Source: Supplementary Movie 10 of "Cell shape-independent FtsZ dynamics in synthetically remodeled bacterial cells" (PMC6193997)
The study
The authors grow living Escherichia coli in micron-sized holes moulded in agarose, so that the cells take on unnatural shapes, and examine the cell division protein FtsZ in them. The drugs A22 (perturbs MreB and the rod shape) and cephalexin (blocks division) make the cells grow into shapeable blebs that cannot divide.

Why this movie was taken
It extends the time-lapse imaging to more complex outlines. Drug-treated cells express FtsZ-mCitrine from a plasmid, at about 30% of total FtsZ; the grey-scale signal is FtsZ-mCitrine. Cells are viewed along their long axis, at the division plane. It is a montage of four separate cells; clockwise from top left: heart, pentagon, triangle and half-moon holes. Probably epifluorescence at room temperature. Time-lapse series for kymographs were taken every 2 s, but the interval for this file is not stated and no clock is printed. A walking average over 2 frames was applied to smooth each movie. Scale bar 1 µm.

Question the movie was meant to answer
How is the FtsZ-mCitrine signal distributed in cells of each shape, and what, if anything, does it do over time?

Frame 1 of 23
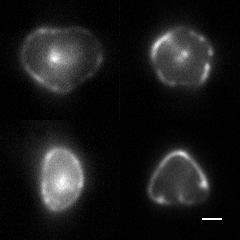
FtsZ, the bacterial relative of tubulin, is assembled along the inner membrane of all four cells, and its band follows each moulded outline instead of closing into a circle. FtsZ binds GTP and polymerises into short filaments, which FtsA and ZipA tether to the membrane. In normal rods these filaments gather at midcell as the Z-ring, which recruits the septal wall-building enzymes. Other work shows that they treadmill, adding subunits at one end and losing them at the other. Here A22 has removed MreB's control of rod shape and cephalexin blocks septal wall synthesis, so FtsZ can be watched without constriction. The test is whether its assembly and dynamics need a round cross-section.

FtsZ-mCitrine is unevenly distributed. The pentagon cell carries separate dense patches with sparse stretches between them, and the heart cell a fainter, patchy rim. In the triangle cell FtsZ runs almost continuously over the apex and both flanks, curved and straighter membrane alike, but thins along the base. The half-moon cell has a high interior signal, probably unassembled FtsZ plus out-of-focus light. The central foci in three cells may be FtsZ at another depth, or aggregates. One frame cannot show whether the patches move.

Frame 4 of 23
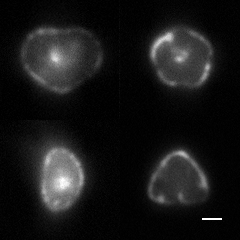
FtsZ is redistributing along the membrane while all four outlines stay fixed, so its polymers, not the cell shape, are changing. In the triangle cell the dense end of one flank fades over the interval while a bead gathers about two thirds of the way up the other flank, so gain and loss occur together in one cell. The foci at the opposite corner and on the base persist. The heart cell's patches blur and shift slightly, and the half-moon's rim becomes more beaded.

In the pentagon cell the separate patches on one shoulder give way to a more continuous arc, the bead at the next corner dims, and the largest patch gains a dense end. These changes come mostly in the last step, when the whole rim also sharpens and the interior focus changes shape, so a focus shift probably exposes part of this pattern. The interior focus therefore cannot yet be called dynamic or static.

Subunit gain at one filament end and loss at the other would remodel clusters this way without moving the cell. Treadmilling is a plausible cause, but no patch yet shows sustained travel in one direction, and local assembly and disassembly would also fit.

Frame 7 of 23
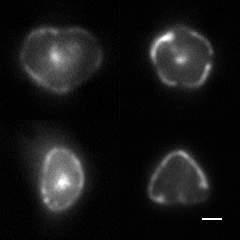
FtsZ keeps exchanging and rearranging along the membrane, so its assemblies are turning over in outlines that stay fixed. In the pentagon cell the dense patch gains FtsZ at its upper end without that end moving forward, while the neighbouring lower patches merge into a more even arc and the gap beside them clears. Denser packing at a fixed end could be subunit addition or bundling of filaments. It gives no direction or speed of travel, and the rim sharpens again in the first step, so focus shares in the change.

In the triangle cell the focus on the base fades progressively, so it is not a lasting deposit as it first seemed. The dense end of one flank, which had faded, builds up again, while the bead on the other flank spreads out and the opposite corner keeps its FtsZ. The half-moon loses an inner spot as a rim bead strengthens nearby, and the heart's band thins at its notch only in the last frame, which could be fluctuation.

The pentagon's interior signal condenses from two lobes into one focus, probably rearrangement of FtsZ at another depth, although focus drift could contribute.

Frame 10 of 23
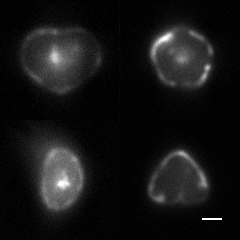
FtsZ clusters are breaking up locally while neighbouring ones persist, so turnover proceeds at different rates around one membrane. In the half-moon cell, the beads at one end of the rim fade step by step until that stretch is nearly even, while a bead across the cell becomes more compact and shifts by only about 0.2 µm toward the nearer tip. Bleaching should dim both, so loss of FtsZ subunits or filaments from the fading site is more likely, although a slight tilt or focus change could add to it.

In the pentagon cell, one bar resolves into two foci over two steps, as its middle loses FtsZ and its lower part gains some. A weaker form of this division was already present, so filaments are being redistributed within a standing patch. The neighbouring arc also becomes uneven, and the interior focus spreads and weakens while the rim stays sharp, which argues against focus drift alone. The dense patch thins at its lower end but keeps its upper end in place.

The triangle cell keeps its FtsZ at both flank ends. The heart's notch gap fills in again, so that thinning was transient. Sustained directional travel, the mark of treadmilling, is still not shown.

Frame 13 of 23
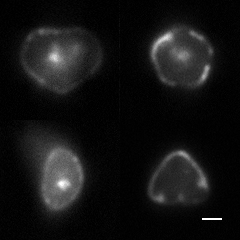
FtsZ is assembling at some membrane sites while it is lost from others, and sites that emptied can be reoccupied. In the triangle cell, the faint streak at the base condenses into a distinct focus, partly restoring the one that had faded. In the half-moon, a bead appears near one end of the rim and persists, while the bead across the cell stays put. Photobleaching cannot produce such gains; recruitment of FtsZ subunits or short filaments probably does.

The split in the pentagon's patch was temporary: its two foci rejoin into one bar, most clearly in the last step, as the neighbouring arc thins in its middle. The heart cell loses FtsZ from one side and its tip, while a denser spot forms on the opposite lobe.

The half-moon's central focus progressively loses a side extension but keeps its core, suggesting a stable mass, possibly an aggregate, with a changeable part nearby or at another depth. These changes fit treadmilling, but no cluster can yet be followed travelling steadily around a cell.

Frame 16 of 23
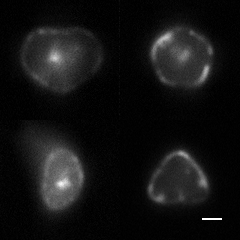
FtsZ is being redistributed within individual arcs, with one end losing polymer while the other gains it. In the pentagon cell, the bar on one shoulder fades step by step, first becoming an even, thin arc, while the small focus at the arc's far end beside the next corner strengthens. That focus grows in place and does not move, so loss at one site and separate recruitment at another explain the change as well as treadmilling does. The interior signal also begins to resemble the opening frames, when a corner focus was visible too, so a changing focal plane may contribute.

The pentagon's largest patch thins along the flank while its opposite end stays put, so subunit loss there is not matched by visible advance. The gap to the next patch widens as that patch concentrates at the corner. The bar across the cell fills in at its middle and becomes more even.

In the triangle cell, FtsZ gathers into a new bead just above one basal corner, mainly in the last two steps, while the upper part of the same flank thins toward the apex. The heart's rim becomes more even. The half-moon's central focus spreads sideways again while its core persists, consistent with a changeable part around a stable mass.

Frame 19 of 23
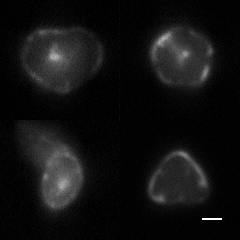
In the triangle cell, an FtsZ bead has begun to travel up one flank. The densest point moves about 0.2 µm away from the basal corner over three steps and broadens as it goes, gaining FtsZ on the apex side and losing it on the corner side. Such gain ahead and loss behind is what treadmilling filaments would produce, although the distance is short and a faint streak already lay ahead of the bead. The membrane between that streak and the apex empties, leaving a gap in the flank, and the base focus nearly disappears while FtsZ at the corner itself persists.

In the pentagon cell, the remnant at the start of the shoulder arc fades while the focus beside the next corner persists, and the bar across the cell shortens from its upper end. The interior signal condenses into a compact focus with a faint streak toward the largest patch. The rim blurs as this happens, and the interior pattern now closely matches the opening frames, so the same focal plane has probably returned. Loss of FtsZ from the shoulder is still likely because it is sparser than it was then, but travel from there to the corner is not shown.

In the half-moon, a rim bead sharpens on the straighter side as the central focus dims and blurs. The neighbouring hazy region also becomes clearer, so a focus shift probably contributes. The central core is therefore weaker evidence for a stable aggregate than I suggested. The heart's rim blurs and then sharpens, so its denser side may also reflect focus.

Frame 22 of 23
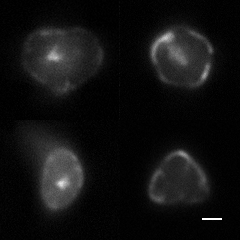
FtsZ continues to travel up the flank of the triangle cell. The dense stretch that was just above the basal corner now peaks about 0.5 µm closer to the apex, and the flank between it and the corner thins before partly refilling. Loss behind and gain ahead over several steps is the best sign of treadmilling so far, although part of the shift may be the bead merging with the faint streak that lay ahead of it. The gap between this stretch and the apex remains. The dense end of the other flank loses most of its excess FtsZ, the corner cluster beside the moving stretch weakens only slightly, and the apex grows relatively denser, so enrichment at a corner is not fixed.

In the pentagon cell, the shoulder arc refills from its emptied end to the next corner, and the thinned flank of the largest patch becomes a continuous arc. New filaments may have assembled there, but several arcs sharpen together as the interior focus spreads into a broad bar, so a focus shift probably explains part of the gain. The largest patch grows denser at its upper end without moving forward.

The half-moon's straight-side rim bead disappears as its central focus sharpens and the neighbouring haze fades, probably partly a focus change. The heart's rim dims along one flank while its interior focus persists, so uniform bleaching alone does not explain it.

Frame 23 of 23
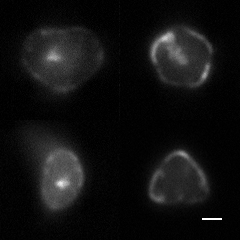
FtsZ keeps rearranging locally in the heart cell while the other three cells hold nearly the same pattern. At the heart's tip, a short streak pointing into the cell gives way to a faint arc lying along the membrane, and the band beside the notch shrinks to a small spot. Filaments reattaching or assembling along the tip could explain the arc, but this is one dim step, so a slight tilt or focus change is just as possible.

The pentagon's largest patch and opposite bar stay put, while the focus at the end of its shoulder arc weakens. The triangle keeps its FtsZ at the apex, one basal corner and the stretch that had moved up the flank, with only a hint of the base focus returning.

Across the movie, FtsZ assembles along the membrane in all four shapes and its pattern changes there, so neither a circular outline nor active constriction is needed for redistribution. One cluster, on the triangle's flank, travelled about 0.7 µm in a single direction over six steps, as treadmilling filaments would. Most other clusters grew, shrank or split in place, and focus changes account for part of what the pentagon and half-moon showed. Treadmilling remains the probable mechanism, supported by other work (PMC9525312); without a frame interval its speed cannot be tested here.

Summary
FtsZ polymerises with GTP into short filaments that FtsA and ZipA tether to the inner membrane. With MreB perturbed by A22 and division blocked by cephalexin, the cells keep fixed moulded outlines while FtsZ rearranges along them. No clock or interval is given, so times are frame numbers.

At frame 1 FtsZ already lines all four membranes unevenly. In the triangle cell it runs over the apex and both flanks, but one upper flank thins steadily after frame 3 and is a gap by frame 18. On the lower part of that flank a bead forms by frame 16 and moves about 0.7 µm toward the apex by frame 22. The base focus fades by frame 7, returns at 13 to 15 and nearly disappears at 19; the dense end of the other flank is lost at 19 to 21. In the pentagon cell, shoulder patches form a more continuous arc by frame 7, separate again by 13, thin by 19 and refill by 23, while the largest patch keeps its place but changes density. The pentagon's interior at frames 18 and 19 closely matches frames 1 to 3, so a focal plane probably returned and part of its change is focus. The heart's rim is faint and changeable, and the half-moon's beads come and go over a high interior signal. Treadmilling is the probable mechanism.

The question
The movie largely answers the question. FtsZ-mCitrine follows the membrane in every shape, as unequal patches and arcs: separate patches in the pentagon, a nearly continuous band with a sparse base in the triangle, a faint patchy rim in the heart, and a beaded rim over a bright interior in the half-moon (frame 1). The distribution changes while the outlines do not. The clearest case is the triangle's flank, where FtsZ is gained ahead and lost behind as the bead moves (frames 16 to 22). In the pentagon, the opposite bar divides and rejoins (frames 7 to 14) while the rim stays fairly sharp. A circular outline and active constriction are therefore not needed for redistribution. The evidence is weaker in the heart and half-moon, where signal is dim or focus drifts. Only one cluster shows sustained travel, partly merging with a streak ahead of it, and no speed can be given.

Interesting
First, FtsZ keeps returning to certain sites: the pentagon's largest patch stays at one corner, its neighbouring gap stays sparse, and the triangle's base focus reappears in place. Anchors, local curvature or nucleoid position could favour these sites. I am fairly sure of the persistence, but not its cause. Imaging many cells per shape with labelled FtsA, ZipA and DNA would test this.

Second, the ends of the triangle's band hook inward, and the pentagon's interior signal lengthens into a bar reaching toward the largest patch (frame 23), where a faint streak already ran in frames 1 to 3 and 17 to 19. FtsZ may continue along membrane at another depth, as an oblique or spiral band. My confidence is low, because out-of-focus light could look similar. Fast three-dimensional super-resolution imaging would distinguish these.

Third, central foci persist in the heart and half-moon while changing shape. They could be aggregates, or assemblies above or below the plane. I am unsure, since focus affects them: the half-moon's focus dims by frame 19 and brightens again by 23. Bleaching each focus and measuring recovery, with z-stacks and a GTPase-deficient FtsZ for comparison, would separate exchanging polymer from inert deposits.

